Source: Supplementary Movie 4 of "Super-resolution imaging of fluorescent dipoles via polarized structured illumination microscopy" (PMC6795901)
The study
The authors develop polarized structured illumination microscopy (pSIM), which uses the polarized excitation of a SIM microscope to measure the orientation of fluorescent dipoles along with a super-resolved image.

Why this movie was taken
It tests pSIM on moving filaments in vitro, without cells. Rabbit striated muscle actin filaments labelled with Alexa Fluor 488-phalloidin lie in a flow chamber coated with full-length smooth muscle myosin, in buffer with ATP and methylcellulose. Colour is a pseudocolour for measured in-plane dipole orientation; no colour wheel is visible in the two frames seen. Large left panel: whole field with scale bar (probably 5 µm). Six small right panels: apparently magnified regions, positions not marked. Frame interval not stated; no clock visible.

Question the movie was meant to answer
How do long and short filaments behave over time, and how does the colour of each compare with its shape and any change of position?

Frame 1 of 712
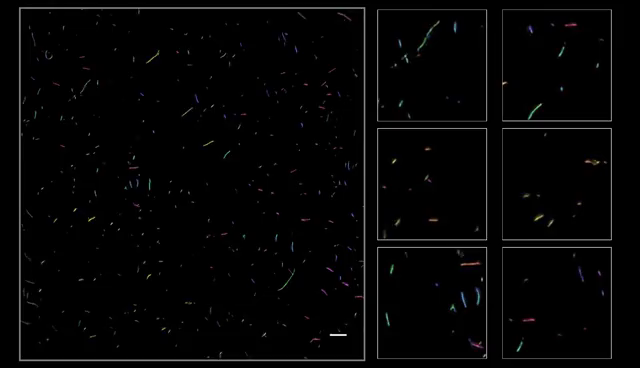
Actin filaments, helical polymers stabilised against disassembly by phalloidin, lie over a bed of full-length smooth muscle myosin. In motility assays generally, surface-held myosin heads bind actin, stroke and release with each ATP hydrolysed, so the filament slides along its own axis with its pointed end leading; smooth muscle myosin normally needs its regulatory light chain phosphorylated to do this. Methylcellulose crowds filaments toward the surface and limits their sideways diffusion. In other work Alexa 488 on phalloidin lies roughly parallel to the filament (PMC7476067), so its dipole orientation should report local filament direction, and the experiment tests whether that reading follows filaments as they move or turn.

At this moment most filaments are short fragments, well under one scale bar long, scattered in many directions with only a weak shared bias. The few long ones, up to roughly one to two bars, are straight or gently curved, as expected of a stiff polymer, though one near the field's edge is bent into a small open loop. Filaments lying in similar directions share a dipole reading, and crosswise neighbours differ; over about 260 elongated filaments the reading turns in step with the long axis, with a median disagreement near 12 degrees. Short fragments look neutral in the wide field only because that panel is reduced in size; in the magnified regions they carry readings too. One frame cannot show whether myosin is moving any of them.

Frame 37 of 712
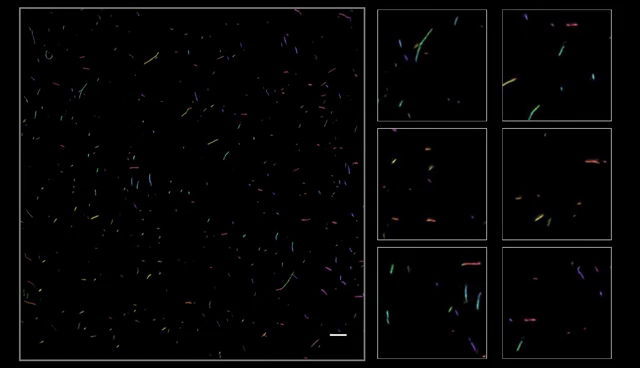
Myosin is now very likely driving some filaments. In the first magnified region, the long filament advances steadily along its own axis, its front end moving forward while its rear withdraws and its length stays about the same. Persistent travel in one direction fits ATP-driven sliding better than diffusion, and phalloidin makes treadmilling unlikely. If so, the leading end should be the pointed end. That front steers onto a steeper path and its dipole reading changes with it, while the rear keeps more of its earlier reading.

Motion is uneven. A filament enters the second region lengthwise and two touching short filaments separate, yet many others, short and long, and the small loop barely move. Those are probably held by weakly cycling or unphosphorylated heads, though this movie cannot show which. Where two neighbouring upright filaments swing round slightly, their readings shift too, whereas stationary filaments mostly keep theirs. So the dipole signal appears to follow direction rather than displacement.

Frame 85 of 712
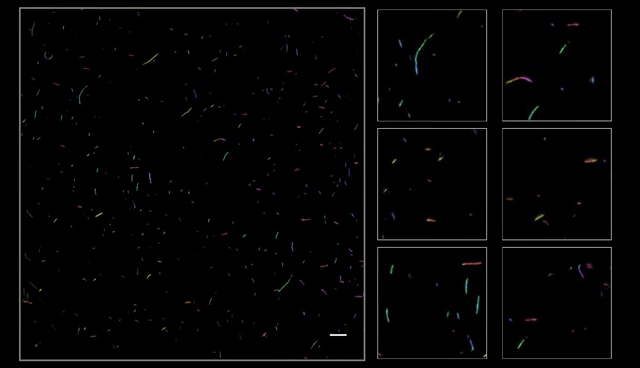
Myosin is now bending filaments as it drives them. The filament entering the second region has pulled its rear inside too, and its front has curved from a rising path through level to falling, making a shallow arch. Its dipole reading grades along the length: the rear keeps the original reading while the front passes through successive new ones as it turns. In gliding assays generally, the free leading tip wobbles thermally until the next head catches it, and the body follows that track; that probably explains this steering. In the first region, the long filament keeps advancing by about a third of a scale bar, its front now steeper and read differently from its rear. A separate short filament has slid along its back the opposite way and now lies end to end with its rear, so two neighbours, probably of opposite polarity, pass without stopping each other.

Other short filaments are not all passive: one in the third region and one in the fourth shift roughly lengthwise, while another in the third pivots with little travel and its reading changes. The loop and several long filaments hardly move, so length alone does not decide mobility. The near-stationary long filament in the fourth region changes reading with only slight tilt, perhaps because another filament overlaps it.

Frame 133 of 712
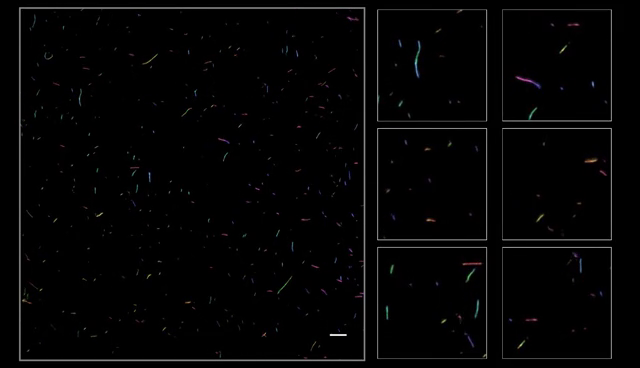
Myosin has stalled the first region's long filament and is bending it instead. Its tip hardly advances, while its rear part kinks, swings sideways by about a fifth of a scale bar and ends up nearly upright, taking a reading close to that of the upright front. The filament stays whole, about one bar long before and after. The short filament that lay end to end with its rear simply glides off the opposite way. A tiny fragment touches the long filament at the kink around frame 97, so the snag is probably there: heads pushing the rear against a held stretch would buckle it.

In the second region the arched filament keeps gliding, length roughly unchanged. Its rear, having passed the bend, loses its old reading and takes those the front showed earlier, while the tip turns steeper into a new one. Dipole reading thus follows local direction along a shared track. A fifth-region filament also glides lengthwise, tilting and shifting its reading.

The stationary long filament in the fourth region drifts back and forth in reading with almost no tilt, so measurement noise or dye wobble now seems likelier there than overlap. The loop stays in place, though one of its ends has crept a short way along its own curve.

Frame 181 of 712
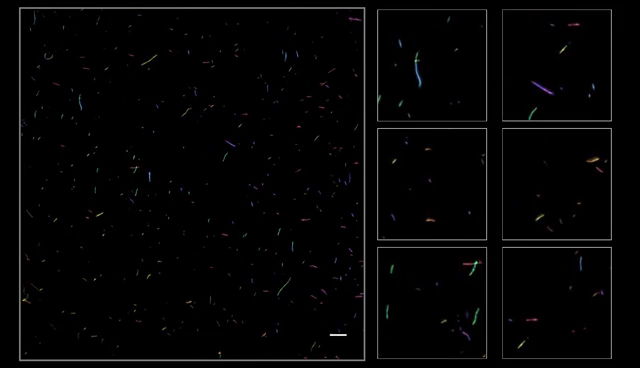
Myosin is sliding the first region's long filament forward again, so the snag has given way. Front and rear advance by similar amounts, nearly a third of a scale bar, while the bend stays put beside a tiny crossing fragment. The stretch behind the bend keeps one dipole reading and the stretch ahead another, as if successive segments follow a fixed track. The short filament that had passed along its back keeps moving away in the opposite direction, as expected for a neighbour of opposite polarity.

In the second region, the arched filament straightens early as it glides, and its reading becomes more uniform. Its steep tip has probably relaxed elastically before heads could fix the turn.

In the fifth region, one filament slides across a stationary one, and the crossing brightens with an altered reading, presumably because differently oriented dipoles mix there. A lower neighbour curves and changes reading as it turns. A tiny third-region filament swings in place through several readings that follow its axis, probably pivoting on few heads, so direction can change without travel.

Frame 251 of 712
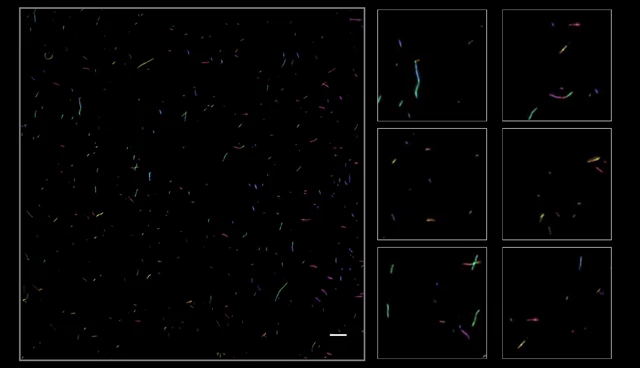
Myosin keeps driving the mobile filaments, and their tips are still being re-aimed. In the second region, the filament glides on straight at first, then its leading tip levels off and turns upward, bending it into a shallow trough of roughly unchanged length. This reverses its earlier turn, which favours chance capture of a wobbling tip by successive heads over a fixed curvature. The tip passes through several new dipole readings, while the rear still reads nearer its earlier orientation.

In the first region, the tip turns onto a new heading and changes reading. The rear passes the old bend and reaches the tiny crossing fragment, losing its separate reading as that stretch straightens, which supports track-following.

The fifth-region filament slides farther across its stationary partner, so crossing does not block it. Two long filaments in the wide field also advance lengthwise; one steepens and its reading shifts. In the fourth region, a short filament steepens and looks shorter, perhaps by partial lift-off or breakage. The loop stays immobile.

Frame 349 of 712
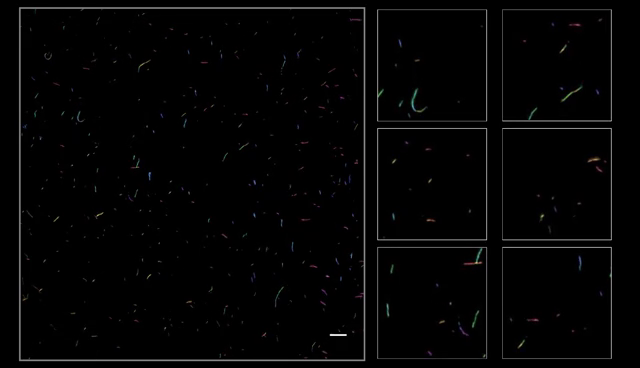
Myosin carries both mobile long filaments through sharp turns, and the tips again lead. In the first region, the tip swings from steep descent through level to slightly rising, hooking the front while the rear advances more straight behind it. The tip's dipole reading steps through intermediate values as it turns. The rear leaves the tiny crossing fragment in place, so that fragment was not attached to it.

In the second region, the tip first rears upright, folding the trough into a tight hook. The rear then whips round within a couple of successive images, blurred in one near frame 289, and hangs below the old bend instead of threading through it. The filament keeps its length, and the resulting arch straightens late into a diagonal with nearly uniform reading. A bent stretch has probably sprung free of a few heads, so bodies do not always follow the tip's track.

The wide-field loop opens too: one arm swings upright, turning the C into a U of the same length, perhaps as a holding head lets go. The tiny third-region filament pivots in place, changing reading. The fifth-region slider has almost cleared its stationary partner, whose own reading looks more uniform again.

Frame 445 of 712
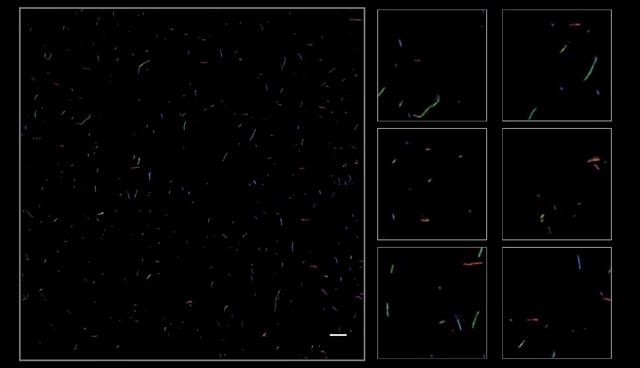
Myosin has carried the first region's long filament through its U-turn: the tip rises diagonally and the rear threads through the bend, which stays roughly in place. Each stretch changes dipole reading as it passes the turn. The tip then rears steeply upward and takes a reading like that of the earlier descending arm, although it now travels the opposite way. Dipole orientation is an axis without head or tail, so it reports the filament's line but not its polarity or heading.

The second-region filament steepens tip first; its rear follows and straightens, and the reading shifts along the body in the same order. As the fifth-region slider's rear leaves its partner, near frames 397 to 409, the partner's end tilts with it and reads differently, then falls back once free. Real bending therefore explains part of the altered reading at the crossing, not only mixed dipoles. The lower neighbour straightens, steepens and changes reading.

Short filaments travel too: one in the third region creeps lengthwise, and a tiny fourth-region fragment moves up against a short filament and stays there, perhaps overlapping it. The opened loop hardly changes.

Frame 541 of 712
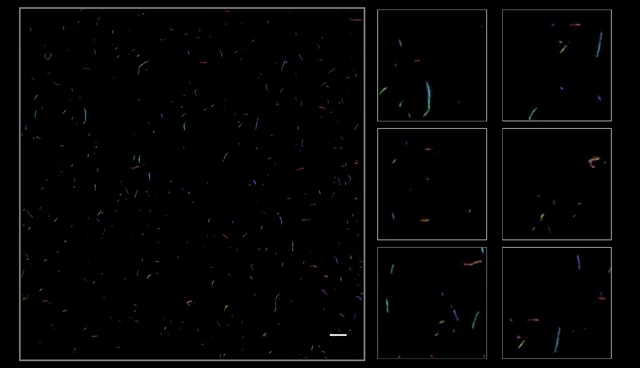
Myosin draws the first region's long filament out of its turn in uneven steps. The tip rises steeply, then gains little ground and sways either side of upright while the rear lags; late in the interval most of the rear is pulled through the bend and lines up with the front. The tip's dipole reading shifts with each sway, and the rear loses its older reading as it straightens. That pause and release probably mean a few heads briefly held the rear.

The second-region filament steepens, its reading changing from the tip backward. The sixth region covers part of the same surface, so the filament gliding lengthwise into it is this same one, not a second example.

The tiny fourth-region fragment separates on the far side of its neighbour, so it probably slid past. Higher up, a short filament that has crept toward the region's stationary long filament now reaches it; its front curves to join the end, so the pair looks like one hook with different readings along it. In the fifth region, the horizontal filament's outer stretch tilts near frame 505 and takes a new reading, although the upright one is already clear of it. The cause is unclear, but the reading again follows the tilt. The loop hardly changes.

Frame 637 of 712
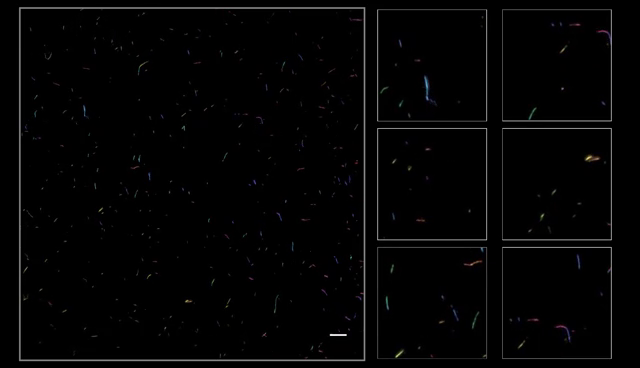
Myosin has turned the second-region filament back on itself. Its tip rears upright, curls over and levels off, while its rear swings from diagonal to upright behind it. The dipole reading changes from the tip backward, so the arch shows clearly different readings along a single filament. The sixth region shows the same filament in an overlapping crop.

In the first region, the front gains little ground while the rear flips from one side to the other and dims, changing reading. Heads pushing the rear against a held front could buckle it, though a loose rear drifting in solution would look similar.

In the fourth region, the short filament that reached the stationary long one slides across its end: its trailing part is drawn in, it swings to a steep angle and takes a new reading, then lies over its partner. The pair becomes compact and brighter because two filaments overlap. A tiny third-region fragment crosses open surface steadily, another sign that short filaments can glide persistently. The wide-field loop opens further as its other end bends outward.

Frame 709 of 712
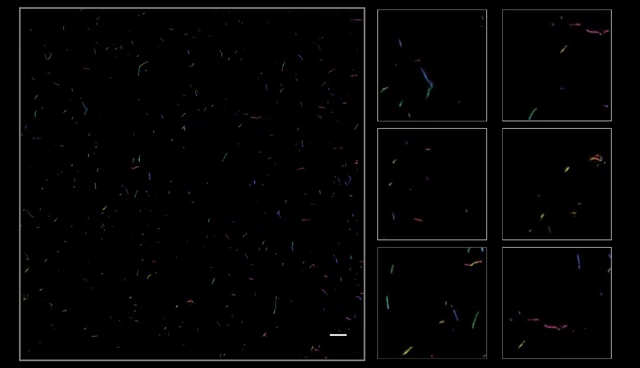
Myosin is gliding short filaments persistently, giving the clearest test yet of the dipole reading. In the fourth region, a short filament crosses open surface by about three-quarters of a scale bar, several body lengths, and keeps nearly one reading. A tiny fragment nearby also travels steadily until it reaches a short neighbour.

The long filament in the second and sixth regions completes its turn: its tip leads onward, its rear is drawn round the bend, and the straightened body takes almost one reading. In the last images its rear blurs and a dim, kinked gap appears. That could be a break or a rear moving during exposure, and the movie ends before it can be told.

In the first region, the rear swings to the other side and changes reading before the front tilts and changes too. The kink between them nearly straightens and then reopens the other way at about the same distance behind the tip, roughly 0.6 bar, while the whole filament creeps forward. A fixed track would leave the bend behind; this bend rides with the filament, so a locally weak point with a poorly held rear behind it now seems likelier.

The overlapping fourth-region pair partly opens into an arch with new readings, and the two can no longer be told apart. The wide-field loop stays in place.

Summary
Smooth muscle myosin, held on the surface, binds phalloidin-stabilised actin filaments and in ATP very likely slides them along their axes. The movie holds 60 successive images for about 12 frames each; no frame interval is given, so times are frame numbers and no speeds follow.

At frame 1, filaments lie scattered with little alignment. By frame 37 the first region's long filament advances lengthwise while many others stay put. A short filament passes along its back the opposite way (25–97). By frame 85 the second region's filament curves tip first. It falls, rises into a trough (frame 251), folds into a hook and whips its rear round (near 289), steepens (445–541) and turns back on itself (637–709). The first region's filament stalls and kinks without breaking (85–133), resumes by 181 and makes a U-turn between 349 and 445. From about 577 its rear swings about a kink. In the fifth region one filament crosses a stationary one (145–421). In the fourth, a short filament slides onto a stationary one (505–637). The loop opens in steps (near 313 and 577–649). Some short filaments pivot in place; others glide persistently from the start.

Tips probably wobble until new heads catch them, and bodies usually, but not always, follow.

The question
The movie largely answers this. Long filaments glide, bend, stall or stay still; short ones stay still, pivot or glide, so length alone does not set mobility. By the end, roughly 40–60% of starting positions are empty among short and long filaments alike. Dipole reading follows local direction. Curved filaments carry several readings at once (frames 133, 251, 637–709), and straightened ones become nearly uniform (frame 541). A short fourth-region filament travels several lengths with nearly one reading (by 709), while a third-region fragment changes reading by turning without travelling, its reading following its axis. The U-turn (by 445) shows that the reading gives an axis, not a heading. There is no colour wheel, but across all filaments the reading turns in step with the long axis, with a median disagreement near 11 degrees; about one in ten disagrees by 30 degrees or more. Short fragments do nearly as well as long ones. Crossings, fast-moving parts and one stationary filament give less reliable readings.

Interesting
Moving and stationary filaments share one surface throughout. Myosin may be patchily phosphorylated or partly inactive, giving local anchors; in other assays, blocking dead heads raises the fraction that moves (PMC6494787). I am sure of the mixture, unsure of the cause. Fully phosphorylating the myosin, removing inactive heads and mapping where filaments stop would test this.

The first region's late kink keeps about the same distance behind the tip, roughly 0.6 bar, while both move forward (613–709). It therefore rides with the filament instead of marking a place on the surface. A weak point, perhaps strained or light-damaged, with a poorly held rear could explain it. Buckling against a held stretch, known for pinned filaments (PMC12056559), fits the earlier stall better (85–133). I am fairly confident that the kink travels with the filament, unsure why. Lower light dose, varied head density and recording height would help separate these.

The second region's filament folds within a few micrometres, if the bar is 5 µm (near 277, and again by 637). Other work puts the persistence length of phalloidin-actin near 17 µm (PMC9696012), so motors probably add bending force beyond thermal motion. I am fairly confident that the turns are sharp, less so about the cause. Comparing curvature between gliding filaments and those diffusing without ATP-driven motors would test it.

